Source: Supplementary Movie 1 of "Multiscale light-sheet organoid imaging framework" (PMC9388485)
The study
The authors build an imaging and image-analysis pipeline for filming mouse small-intestinal organoids in 3D for days, segmenting and tracking their cells and nuclei.

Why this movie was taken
It shows the main recordings used with the pipeline. Organoids express H2B-mCherry (nuclei, shown gray) and mem9-GFP (membrane, shown red). Sorted cells from dissociated organoids were embedded in Matrigel drops; recordings start from single cells or spheres of a few cells. No test compound is mentioned for these recordings; culture medium contained Wnt3a-conditioned medium and a ROCK inhibitor for the first 3 days, plus CHIR99021 on the first day, and was exchanged daily. Several separate recordings are tiled in one frame, each a maximum intensity projection of a light-sheet stack (2 µm z-steps, acquired every 10 min). Recordings differ in length, so a tile may go blank when its recording ends; one in the last row was used for fixation. The printed clock (hh:mm:ss) runs from 00:00:00 to 110:40:00. Scale bar 25 µm.

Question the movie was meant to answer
How do the size, shape and cell arrangement of individual organoids change over several days, and how do the recordings compare?

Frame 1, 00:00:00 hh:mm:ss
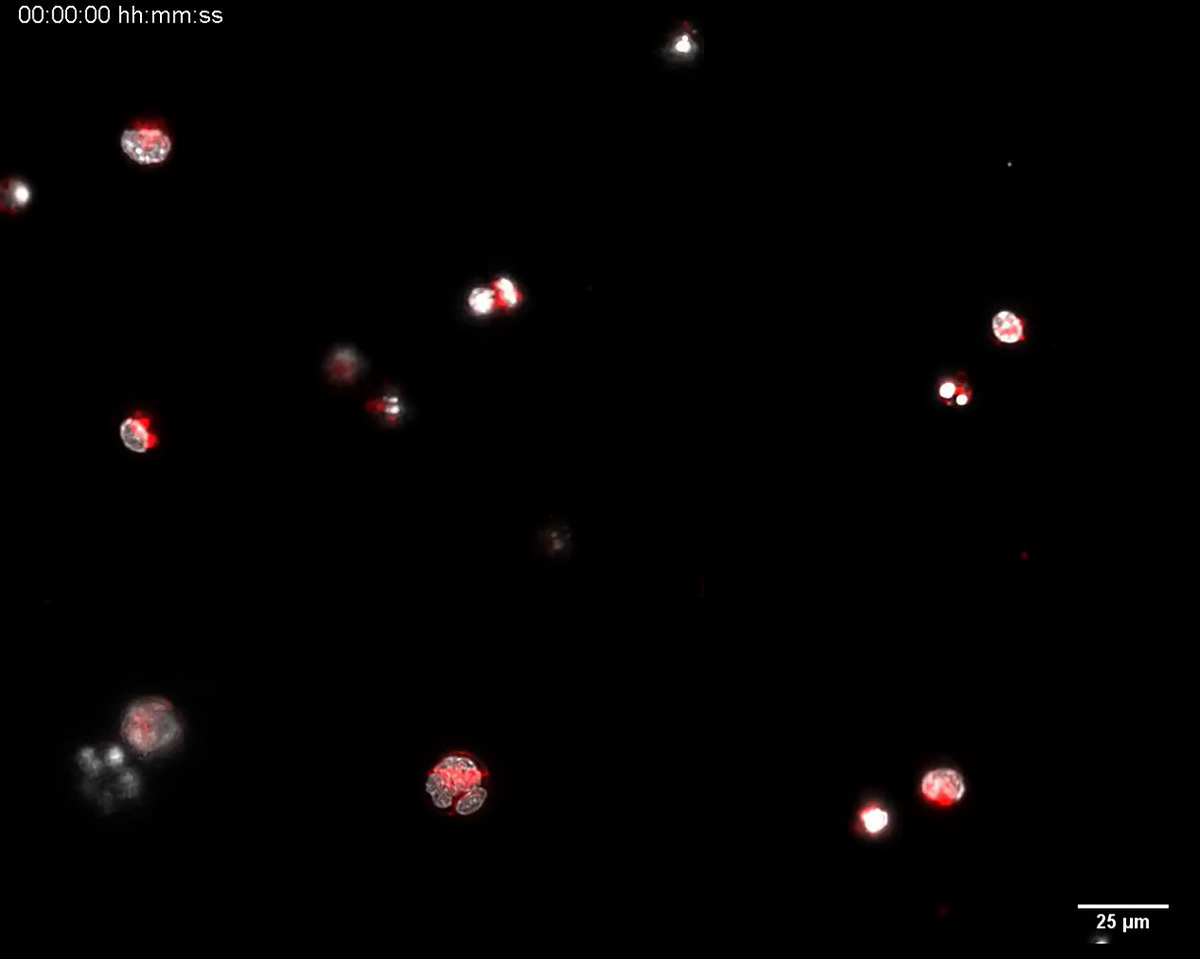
These recordings follow mouse intestinal epithelium rebuilding itself from one or a few cells. H2B-mCherry marks chromatin, so it reports division and death; mem9-GFP marks membranes, so it outlines cells. In the gut, Wnt-dependent stem cells divide beside Paneth cells in crypts, and their progeny differentiate toward the villus. In other work, isolated cells in Matrigel recreate this: they proliferate into a hollow, polarised cyst with apical surfaces facing the lumen, then some cysts break symmetry, form Paneth cells and bud crypts. Here Wnt3a, CHIR99021 and ROCK inhibitor support the start, sustaining Wnt signalling and limiting the death that detachment triggers. The movie asks how far each founder gets along this path, and how differently.

At time zero there is no epithelium with a visible lumen. Four founders are solitary cells with one textured, intact nucleus, and mem9-GFP is often concentrated on one side, perhaps cytoplasm and membrane displaced by the nucleus or a remnant of earlier polarity. One sphere, about 17 µm across, already packs several nuclei within a shared membrane outline; a second small sphere, still out of focus at the lower left, touches a cluster of fragmented chromatin. The bright pair in the upper-middle recording is ambiguous: condensed chromatin with membrane between could be two daughters finishing division. Elsewhere, small, round, very bright chromatin bodies look pyknotic or fragmented, so those cells are probably dying after dissociation and sorting.

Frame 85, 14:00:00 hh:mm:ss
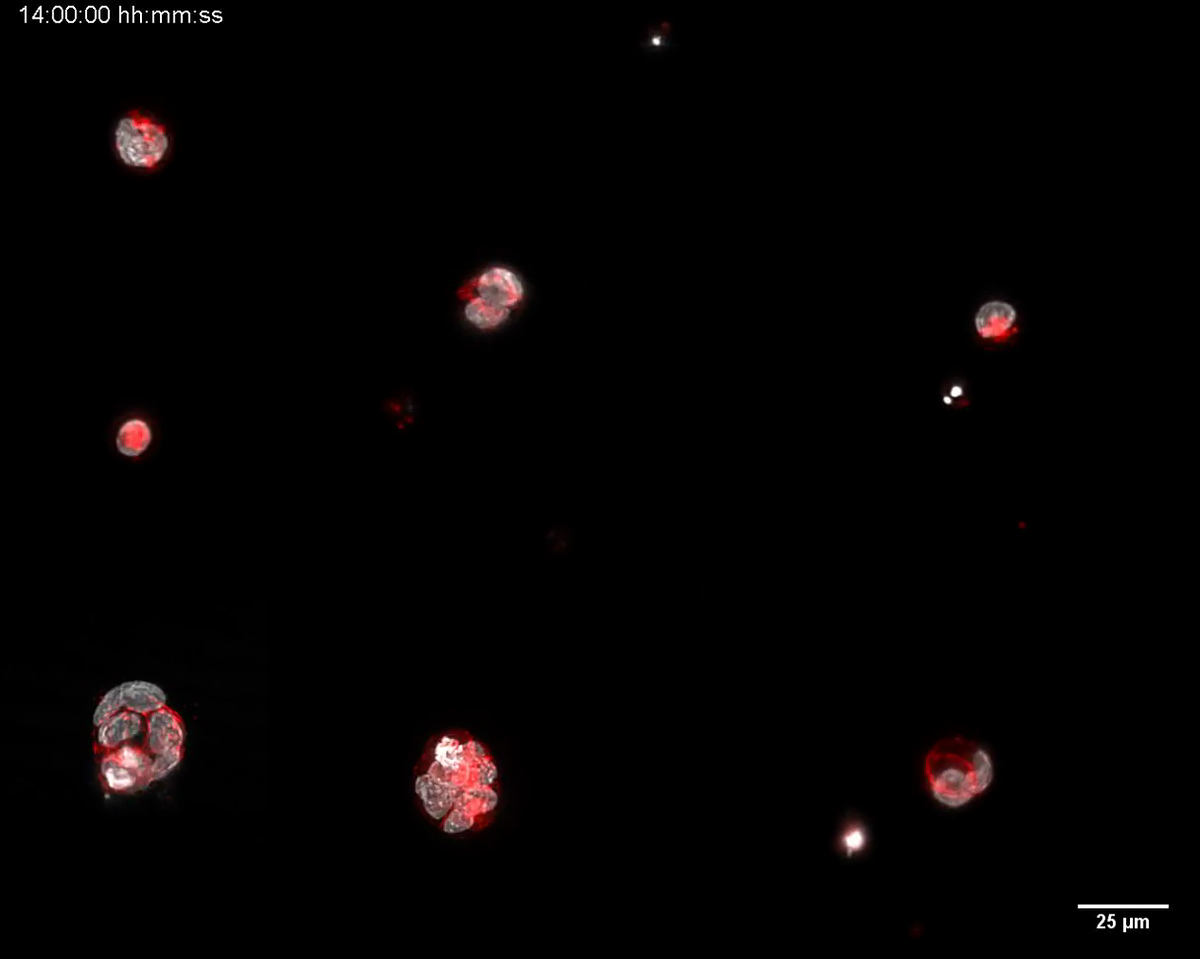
The surviving founders are re-entering the cell cycle, but not in step. The two multicellular spheres add nuclei fastest: one reaches about 22 × 28 µm, and a clump of condensed, textured chromatin at its edge looks like a mitotic cell. The other, beside the debris, now arranges nuclei around a dark centre; this could be an early lumen, but a projection cannot establish that. Two solitary founders have become doublets: the lower-right one, beside the persistent bright corpse, by about 8 h, and the upper-left one through a visible chromosome plate at 10:40. Two others still have one nucleus, perhaps in a longer lag or out of cycle.

The upper-middle pair was finishing division when filming began: within an hour its chromatin decondensed, and it now holds two large nuclei separated by membrane. Other compact bodies shrank, faded or stayed condensed, consistent with death. Wnt activation probably favours this proliferation and ROCK inhibition survival, though neither is tested here. Neighbour contacts may help the spheres, or they may simply have started further along.

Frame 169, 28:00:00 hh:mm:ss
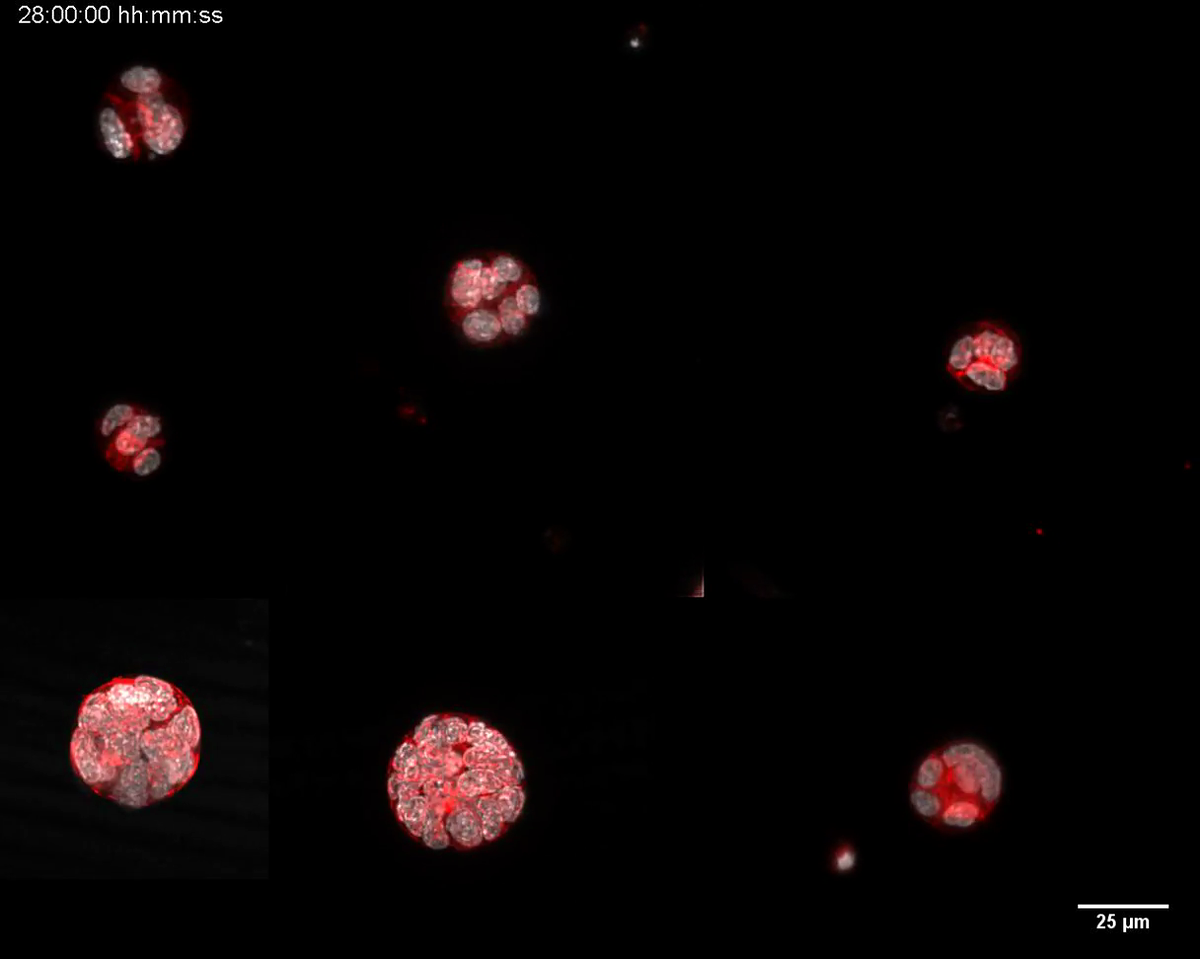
All the living founders are now proliferating, so the two that still had one nucleus were lagging rather than out of cycle: each first becomes a doublet and, by 28 h, shows about four nuclei. Their first and second divisions are roughly 7-12 h apart. In the upper-middle clone, several nuclei condense together about nine hours after its previous mitosis, leaving at least six; sisters probably remain nearly synchronous because they inherited the same cell-cycle timing.

The two larger spheres divide less synchronously, with successive condensed chromosome clusters and separating pairs, and reach about 36-38 µm across. Their irregular clumps have become smooth and round, suggesting that adhesion and cortical tension now bind the cells into one epithelium. The nuclei lie partly around the periphery, with mem9-GFP between and inside them, as expected of a polarising cyst. The left sphere's dark centre came and went and is now hidden beneath overlapping cells, so a stable lumen is unproven. The dead remnants are fading without reviving.

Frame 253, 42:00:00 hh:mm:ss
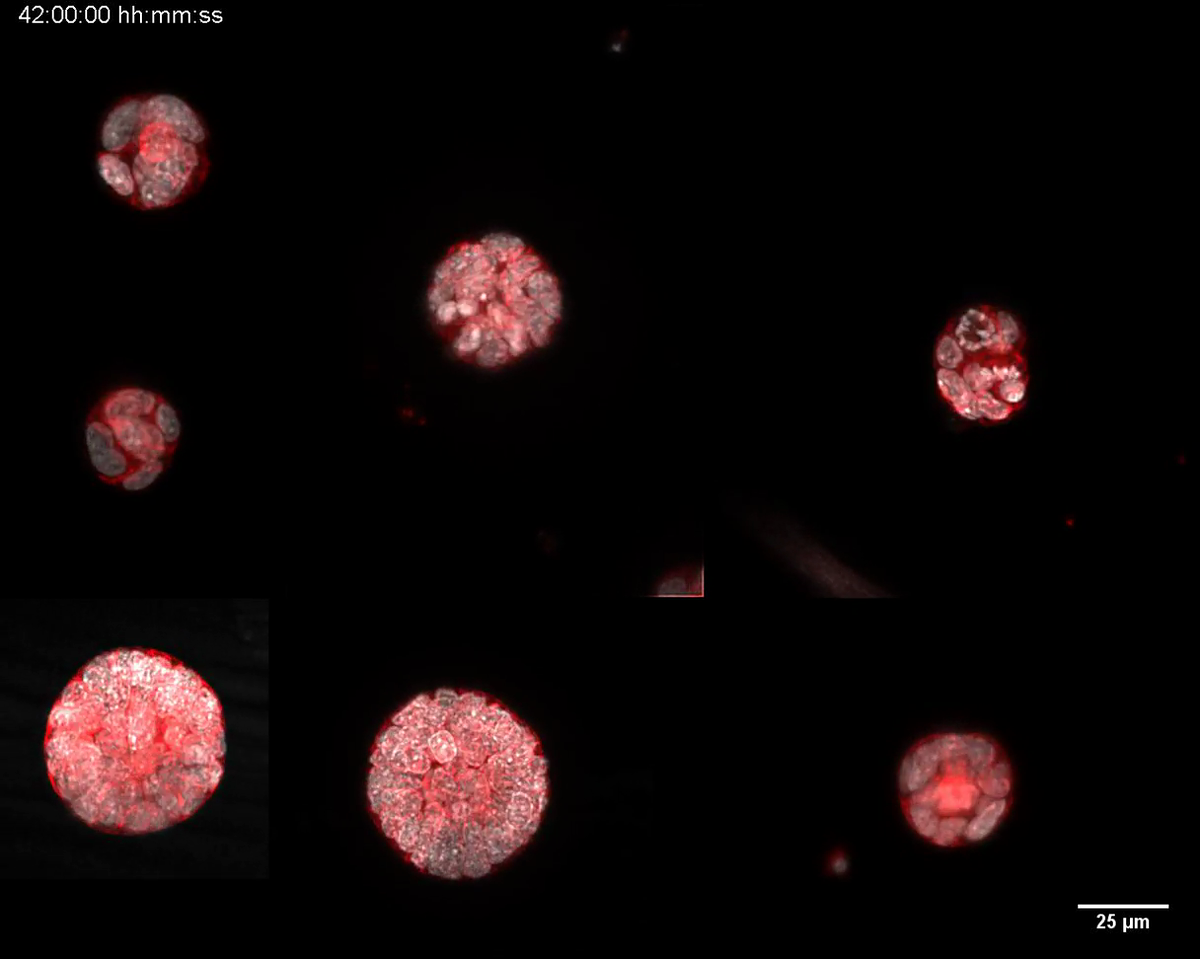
All the clones are still cycling, and the cells are increasingly arranged as an epithelium, with nuclei outward and membrane inward. In the lower-right clone, mem9-GFP builds into a persistent central focus ringed by nuclei. This is probably apical membrane gathering where a lumen will open, though stacked lateral membranes would look similar in projection.

The upper-middle clone condenses several nuclei at about 33 h and again near 40 h, while others stay in interphase, so its inherited synchrony is only partial. The smaller left clone divides at about 35 h, with at least two mitotic plates together. In the right clone, a chromosome ring and a row of condensed chromosomes mark cells dividing now. The upper-left clone has few nuclei of very unequal size. One cell separates two small chromosome plates at 39 h; an hour later its oversized neighbour condenses a chromosome mass roughly 17 µm across and splits it into two large masses by 40:20. That cell probably carries extra genome copies, perhaps after an earlier failed cytokinesis or nuclear fusion, yet it still divides.

The two big spheres reach about 50 µm, roughly 2.5-fold more volume if spherical. They remain round: neither has budded, and a lumen is still unproven.

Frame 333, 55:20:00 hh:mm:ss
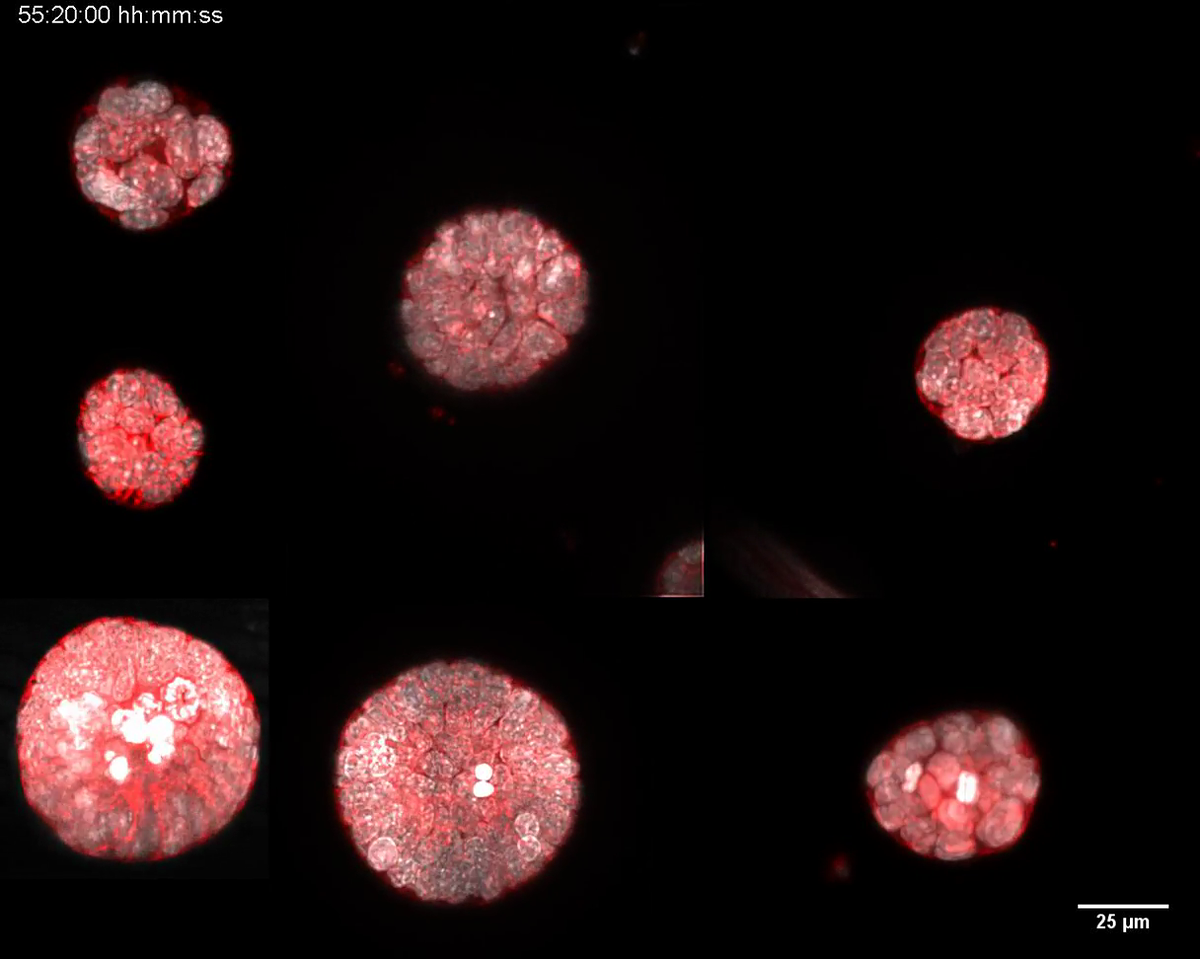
The larger cysts now pair proliferation with cell loss. In the left sphere, intensely compact H2B bodies appear near the centre by about 49 h and accumulate for over six hours, too long for mitosis. They are probably dying cells shed apically, with the debris trapped inside, which strengthens the case for a lumen. Radial mem9-GFP streaks suggest tall cells with lateral membranes running inward. The neighbouring sphere holds a similar compact pair for over two hours, so death is likelier than anaphase. Both still reach about 67 µm, roughly 2.4-fold more volume, without budding.

In the lower-right clone, parallel chromosome plates lie beside the central membrane focus: a cell in anaphase, dividing near the presumed apical surface, as nuclei do in other columnar epithelia. The right clone divides in another burst near 51 h, about nine hours after its last. The smaller left clone divides near 44 and 46 h, then its mem9-GFP becomes brighter and speckled abruptly at about 46:20. The upper-left, right and lower-right clones also brighten between about 45:20 and 46:40, so a shared event, such as the daily medium exchange or a change in illumination, is a likelier trigger than division. The upper-left clone grows but keeps unusually large nuclei, perhaps polyploid.

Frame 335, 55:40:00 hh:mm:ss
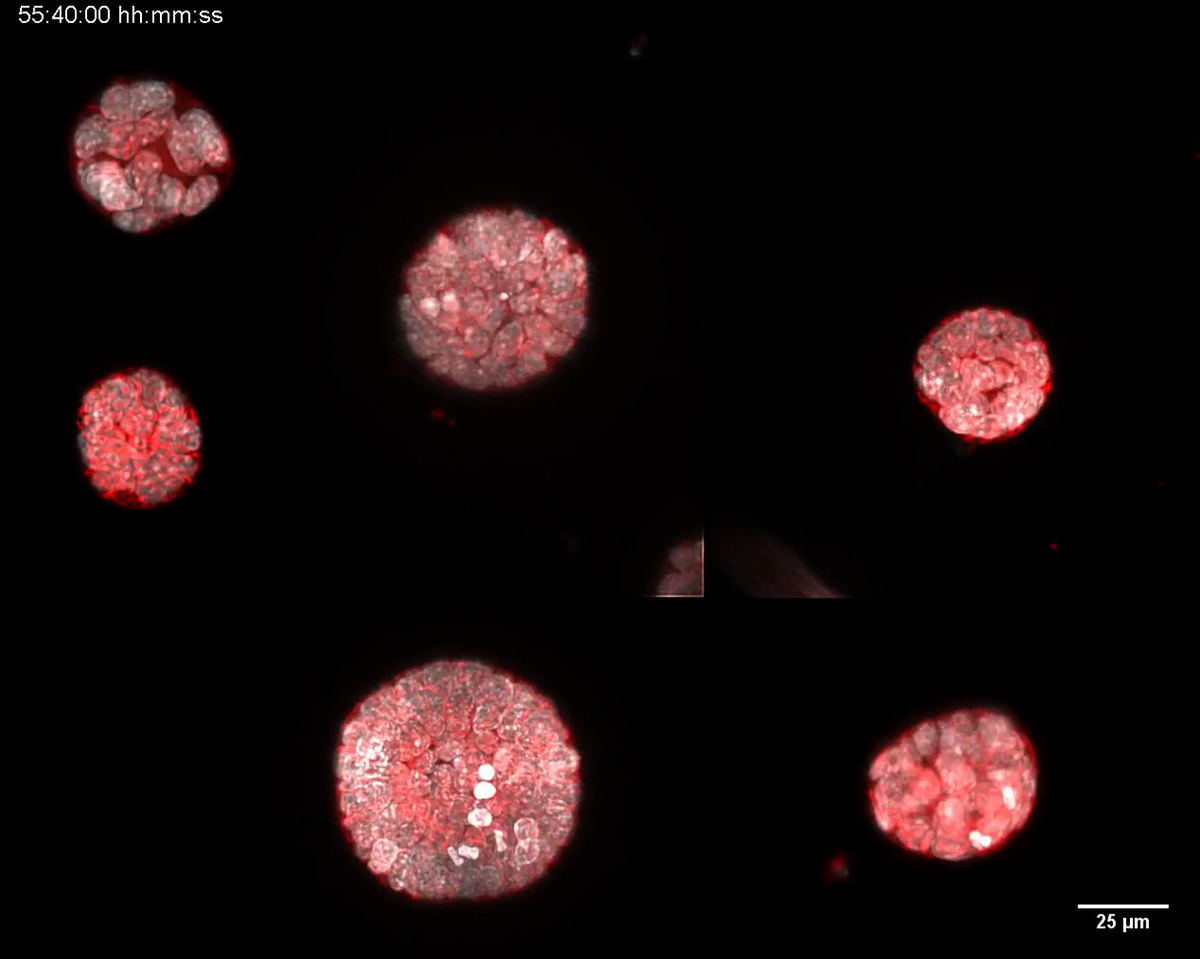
The left sphere has not died or burst: its recording has ended because this was the cyst taken for fixation and staining, so its living cells can no longer be followed. In its last frame, a chromosome rosette beside the dying cells resembled a prometaphase cell seen end-on, so it was probably still dividing.

The neighbouring sphere shows death and mitosis side by side. Its compact H2B pair persists unchanged and unseparated, which fits pyknotic cells. Just below, irregular chromosome bars have appeared within 20 minutes, probably cells at metaphase or anaphase; a third, lumpy body may be a condensing nucleus or another dying cell. Its diameter holds at about 67 µm, so growth is invisible on this timescale.

In the lower-right clone, the central anaphase plates are gone, and two bright chromatin clumps now lie near the periphery. They may be daughters returning outward, but rotation or another dividing cell could explain them. The right clone's interior gap remains ambiguous as a lumen.

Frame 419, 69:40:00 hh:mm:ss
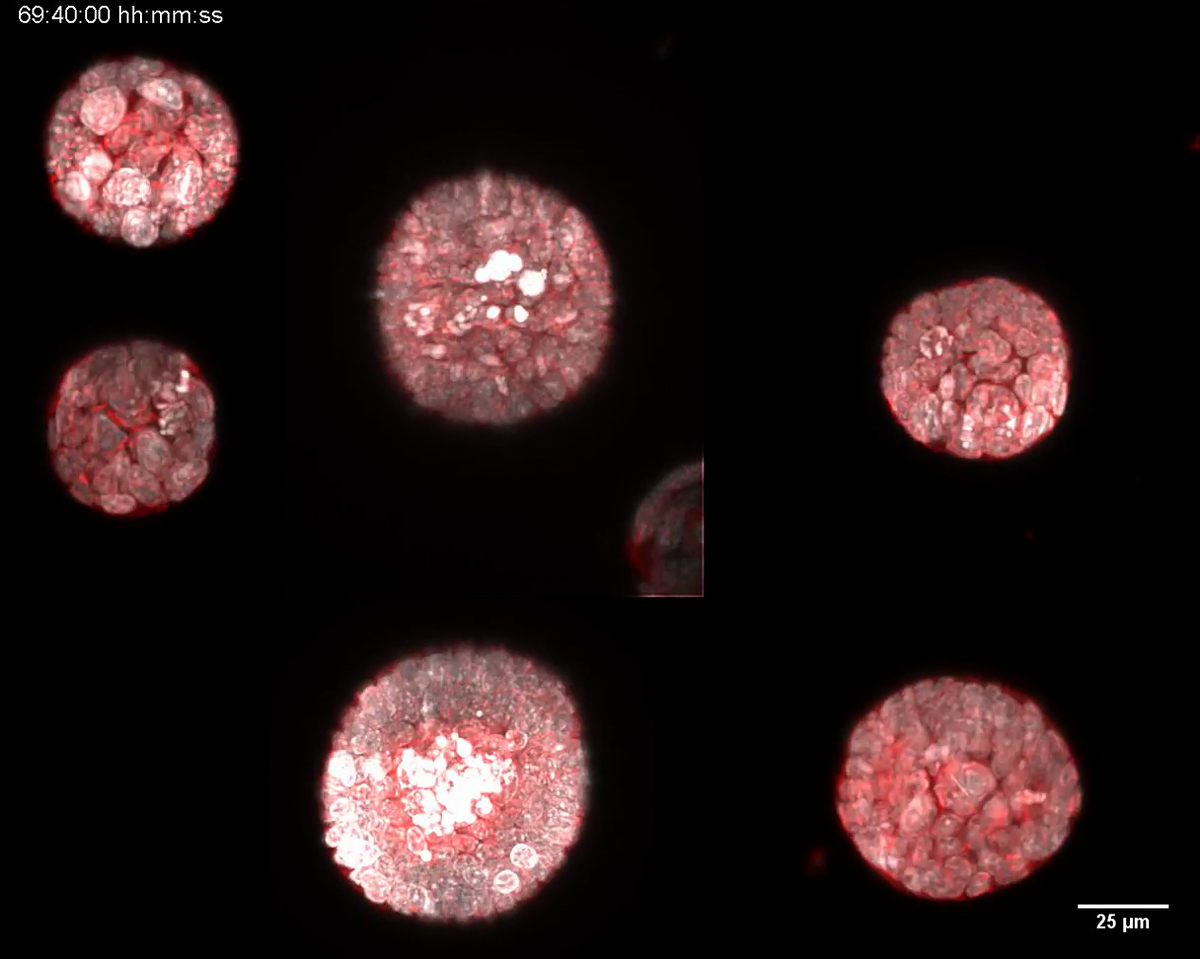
The clones have reached different balances of growth and loss. In the remaining big sphere, the few compact H2B bodies become dozens, mostly between 58 and 63 h, and stay together at the centre inside a rim of living cells. This suggests a real lumen that traps shed dying cells. The sphere still widens from about 67 to 75 µm, so division outpaces loss, but more slowly. Crowding may drive the shedding, though damage or nutrient shortage could too. The brightest peripheral nuclei persist for hours, so they are not simply in mitosis.

The lower-right clone roughly triples its volume, with many condensed nuclei near 60 h and a few dividing cells now. The upper-middle clone more than doubles; small central bodies persist for hours, while a large bright cluster is new and probably dying.

The smaller left clone's speckled mem9-GFP resolves into clean cell borders after divisions near 63 h, so that state was reversible. The right clone's gap is no longer evident, which weakens it as a lumen. The upper-left clone keeps several oversized nuclei among smaller ones. None has budded.

